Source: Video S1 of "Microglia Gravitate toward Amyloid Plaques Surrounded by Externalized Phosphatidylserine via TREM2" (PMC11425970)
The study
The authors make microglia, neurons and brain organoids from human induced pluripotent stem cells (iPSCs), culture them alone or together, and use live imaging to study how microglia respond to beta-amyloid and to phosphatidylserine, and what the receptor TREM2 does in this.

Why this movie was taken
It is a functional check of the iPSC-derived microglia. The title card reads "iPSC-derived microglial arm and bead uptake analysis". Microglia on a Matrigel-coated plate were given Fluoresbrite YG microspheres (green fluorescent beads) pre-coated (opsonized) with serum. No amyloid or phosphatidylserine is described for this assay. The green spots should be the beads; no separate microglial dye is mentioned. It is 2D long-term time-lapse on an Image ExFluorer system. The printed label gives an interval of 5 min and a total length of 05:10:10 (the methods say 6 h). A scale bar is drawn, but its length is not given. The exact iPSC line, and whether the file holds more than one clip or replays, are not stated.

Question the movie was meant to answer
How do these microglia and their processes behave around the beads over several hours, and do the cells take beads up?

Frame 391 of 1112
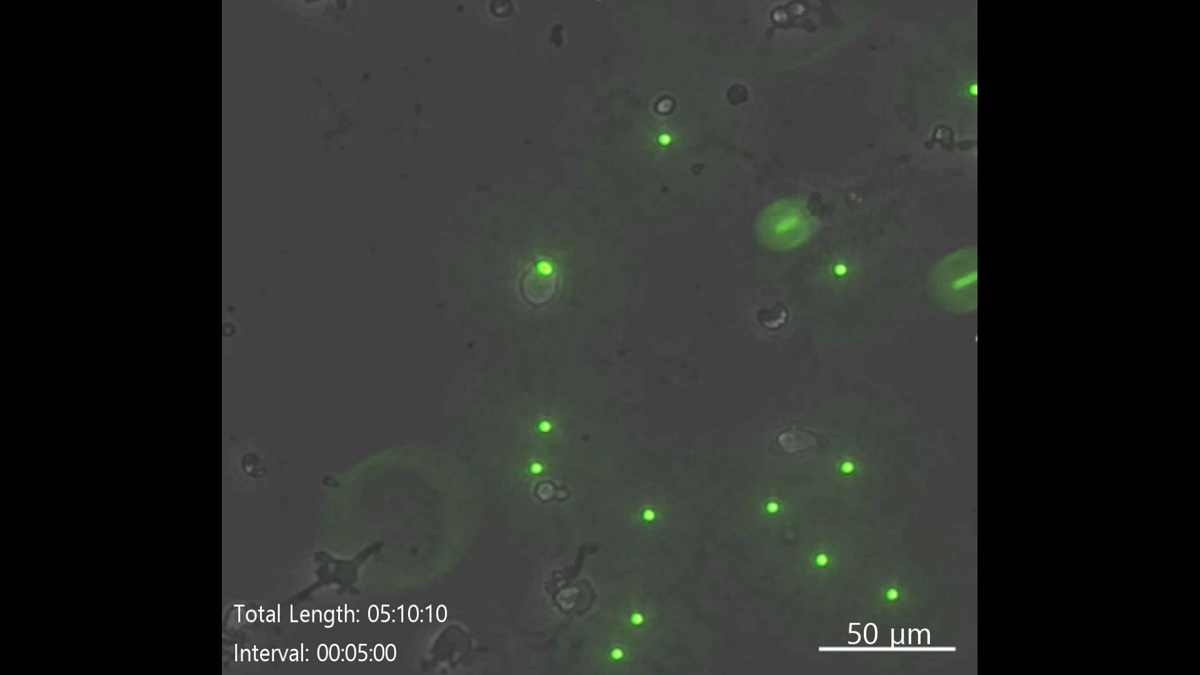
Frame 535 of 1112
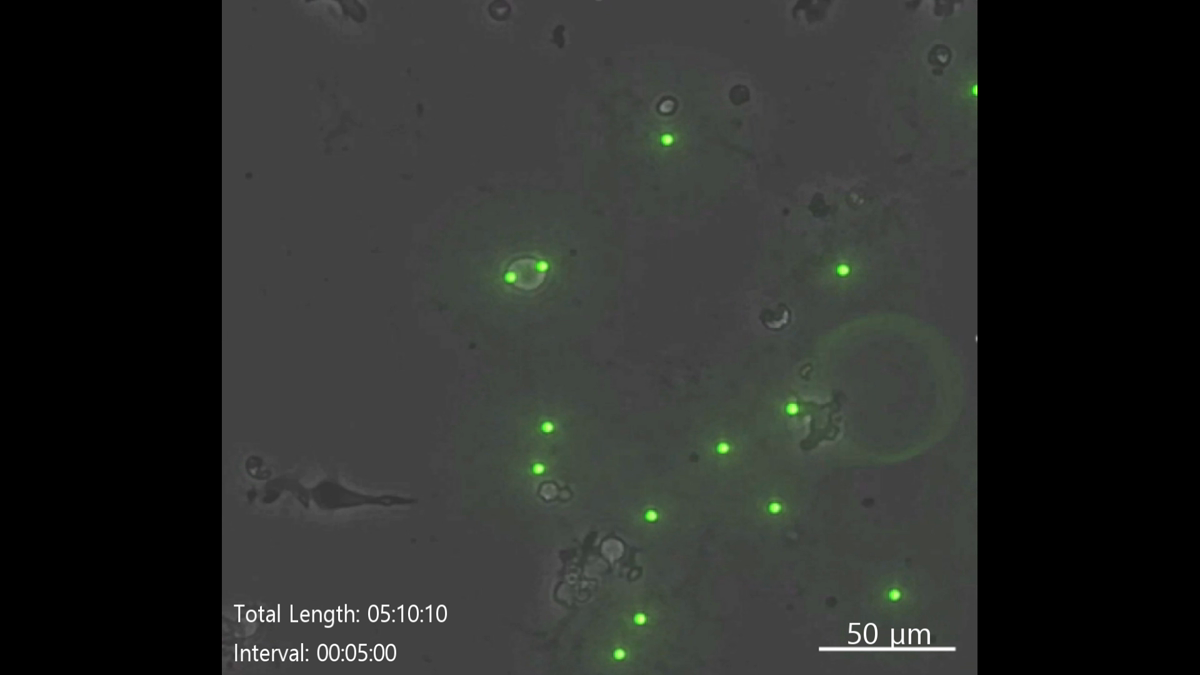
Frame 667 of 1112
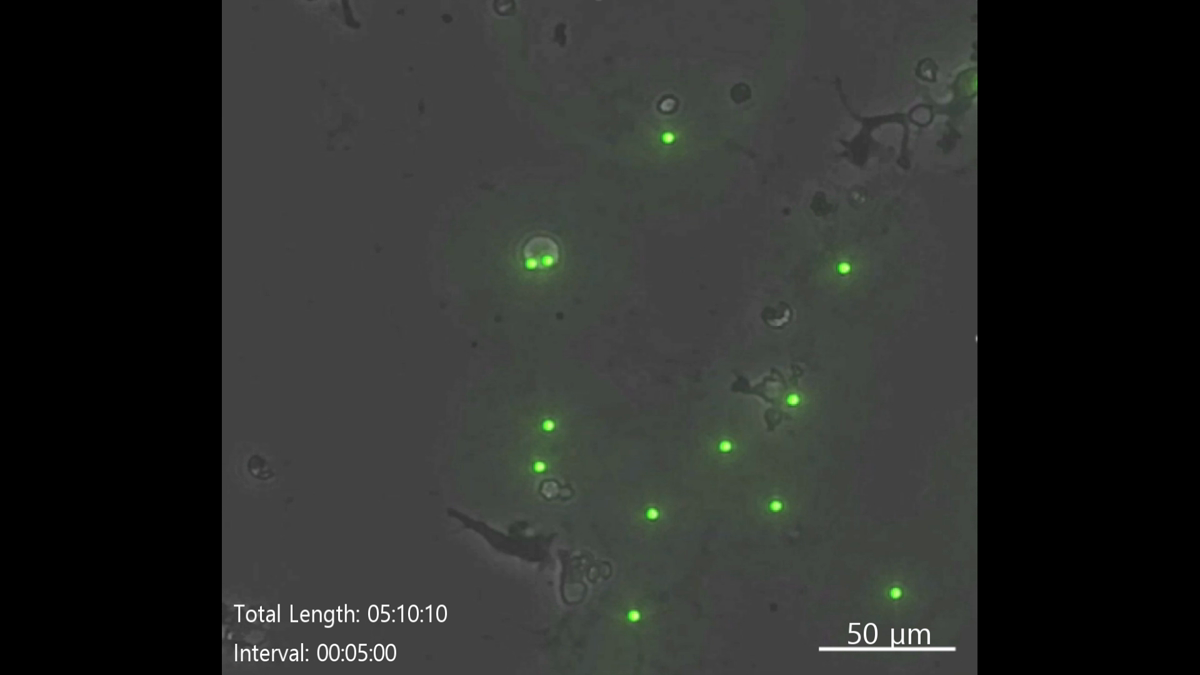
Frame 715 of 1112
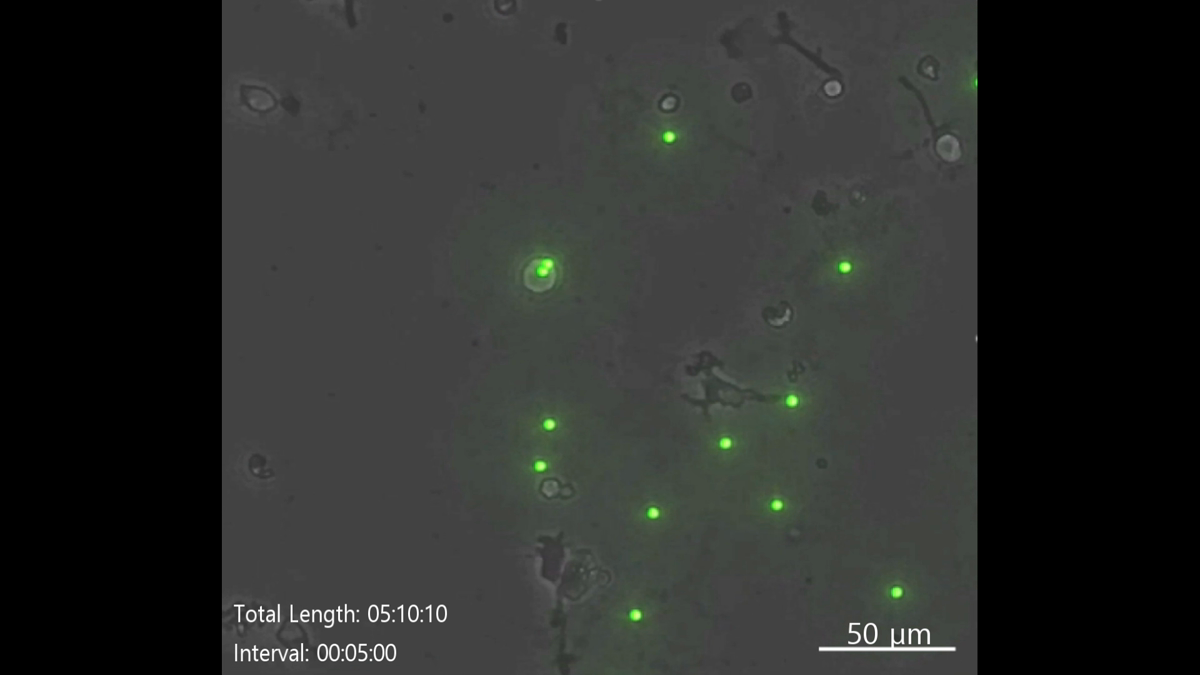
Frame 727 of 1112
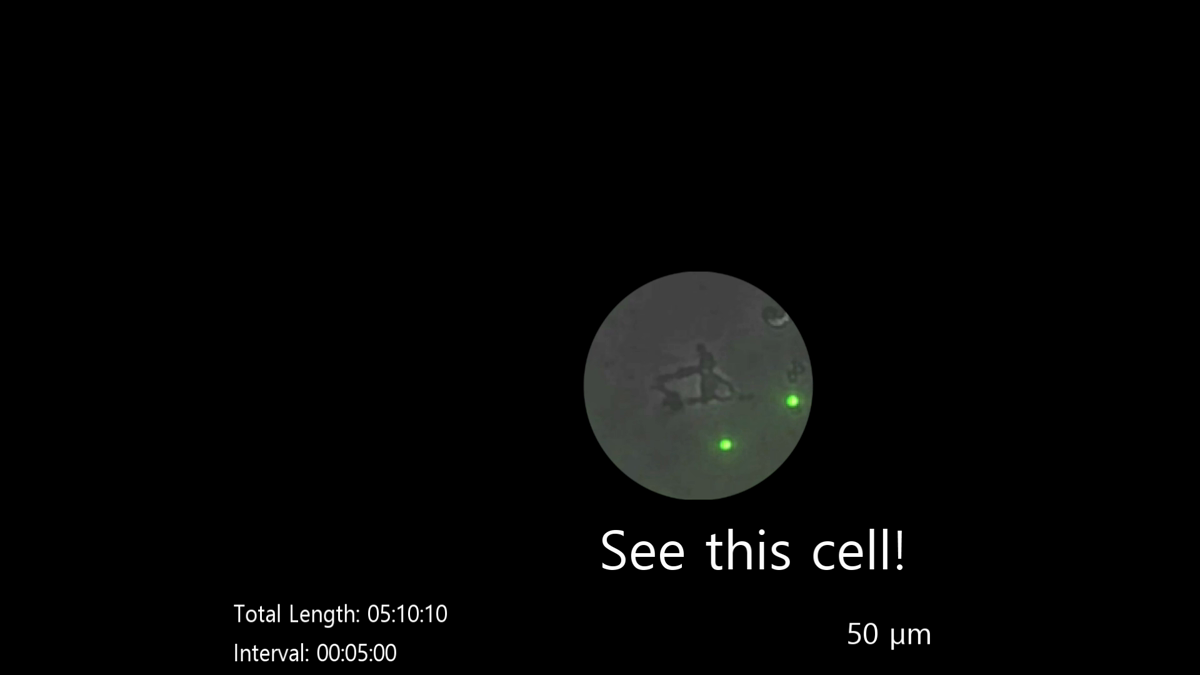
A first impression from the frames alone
One bead of the pair seems to act as a fixed anchor, and the cell swings around it for hours before leaving. Seen: after the early overlap, a bead is always found within roughly 4 µm of one spot relative to the stationary beads. The cell body meanwhile lies below it (275-423), beside it (535-602), above it (632-691) and below it again (715 on). The other bead moves further, out to about 12 µm away at 535 and back. At 1099-1108 the cell leaves and the abandoned bead is still at that spot. This corrects the earlier notes, which said both beads were carried around the cell. Inference: the outer bead was probably stuck to Matrigel throughout, and the cell was tethered to it while other cells travelled tens of micrometres. An immovable opsonized target may hold a microglial cell in place. Identity is uncertain where the beads overlap (about 304-513 and 715-829), so they could have swapped.

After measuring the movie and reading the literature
Microglia circles a stuck bead, then leaves it
One human microglial cell stayed for about five hours beside a fluorescent bead that moved only a few micrometres, swung from one side of it to the other, and finally crawled off with a second bead and left the first behind.

Whether a bead can hold a microglial cell in place cannot be decided from this film. That needs many cells on anchored, loose and absent beads; the film has one long stay. The only long-lived bead-free cell I could compare also stays on its spot from frame 261 to 1081, which speaks against the claim, although it is attached to a clump of debris.

What is seen is narrower. One cell touches two beads for about five hours. I tracked both in 61 source images after removing stage drift. The outer bead never goes more than 3.5 µm from its median position, while the inner one reaches 12.6 µm before the cell leaves. The cell body passes from below the outer bead to its right, left, above and below again. At the end it crawls off with the inner bead and leaves the outer one. The beads come within 3.3 px at frame 487 and could have swapped; with swapped labels the confinement still holds, at up to 3.6 µm.

The first reader's 'fixed anchor' is wrong. Control beads have rms 0.05-0.12 µm; the outer bead has 1.64 µm, and follows the steps of the body (r 0.68 and 0.76) by a small fraction of its movement. In x the positions hardly correlate (r 0.18). It shifts back 0.55 µm as the cell leaves, a single step in the fade-out.

Across 7 contacted beads with a scorable fate, 3 went with a cell and 4 were left. Three of the four left were displaced in contact, by about 3 µm, and one was not. Two of the four were swung around: the pair's bead, and bead J, whose cell left after about 95 min. So beads that can be tugged but do not come away are the simplest reading, at about 65%. Against it, J crept about 1.2 µm before any cell touched it. What binds the beads, what the cell grips with and why it leaves are untested, and so is internalization.

The paper uses the assay to validate phagocytosis. Figure S1d shows another cell taking bead C from this same movie; Figures 1 and 2 have no beads, nor do movies S2-S4. The nearest paper opened is PMC3791455: macrophages hold surface-bound bacteria they cannot free by pulling. What is left as new is microglia with opsonized beads, the swinging in two cells and abandonment after hours in one. It is a small new case of a known kind.

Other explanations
1. The cell is sedentary for its own reasons (rounded 391-725) and the bead is merely at its contact point (about 25%). For: a bead-free cell near (570,590) stays on one spot from 261 to 1081 (n = 1), and the pair cell travels only after it re-spreads from about 815. Against: that comparison cell is attached to a debris clump, so it too may be held; the pair cell's body moves 10-13 µm about the bead.
2. Both beads carried by the cell, the outer one shed at the end (about 7%). For: bead follows body steps (r about 0.7); identity uncertain at 487. Against: the bead moves much less than the body while the body crosses to the other side of it; confinement holds with labels swapped.
3. Outer bead rigidly fixed throughout, as first inferred (about 2%). Against: rms 1.64 µm versus 0.05-0.12 µm in controls. For: it is still within 0.1 µm in the very last step.
4. Tracking, drift or overlap artefact (about 1%). Against: independent control D at 0.10 µm; similar range in well-separated images.

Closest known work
Nearest: PMC3791455 (opened, passages), macrophages and surface-bound E. coli. Same: a target fixed to a surface is held for long (filopodial contacts up to 40 min), pulling alone does not free it, and a lamellipodium beneath lifts it. Differs: bacteria, macrophage line, opsonin-independent. Left as new: microglia with serum-opsonized beads, swinging of the cell from side to side in 2 cells, abandonment after hours in 1.
PMC12486203 (opened, passages): BV2 microglia move more persistently after bead uptake; a different effect and no anchored target.
PMC13076747 (opened, passages): microglia adhere to and strip surface-immobilized complement; a coating, not particles.
PMC13117700 (opened, passages): macrophages extend and backtrack on opsonized microneedles; a bead can stay attached for long without engulfment.
PMC5691206 (abstract only): cell aggregates clear microparticles from a substrate.

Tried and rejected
First crops missed the pair. First tracker failed. First two-bead fit lost the pair before 521, replaced by a bounded multi-start fit. Body segmentation before 355 and after 829 took beads or part of the cell and was not used. Identity swap at 487 tested: confinement holds. Rejected: rigid anchor; stage drift. Not possible here: uptake versus surface binding, adhesion strength, dwell-time statistics against bead-free cells.

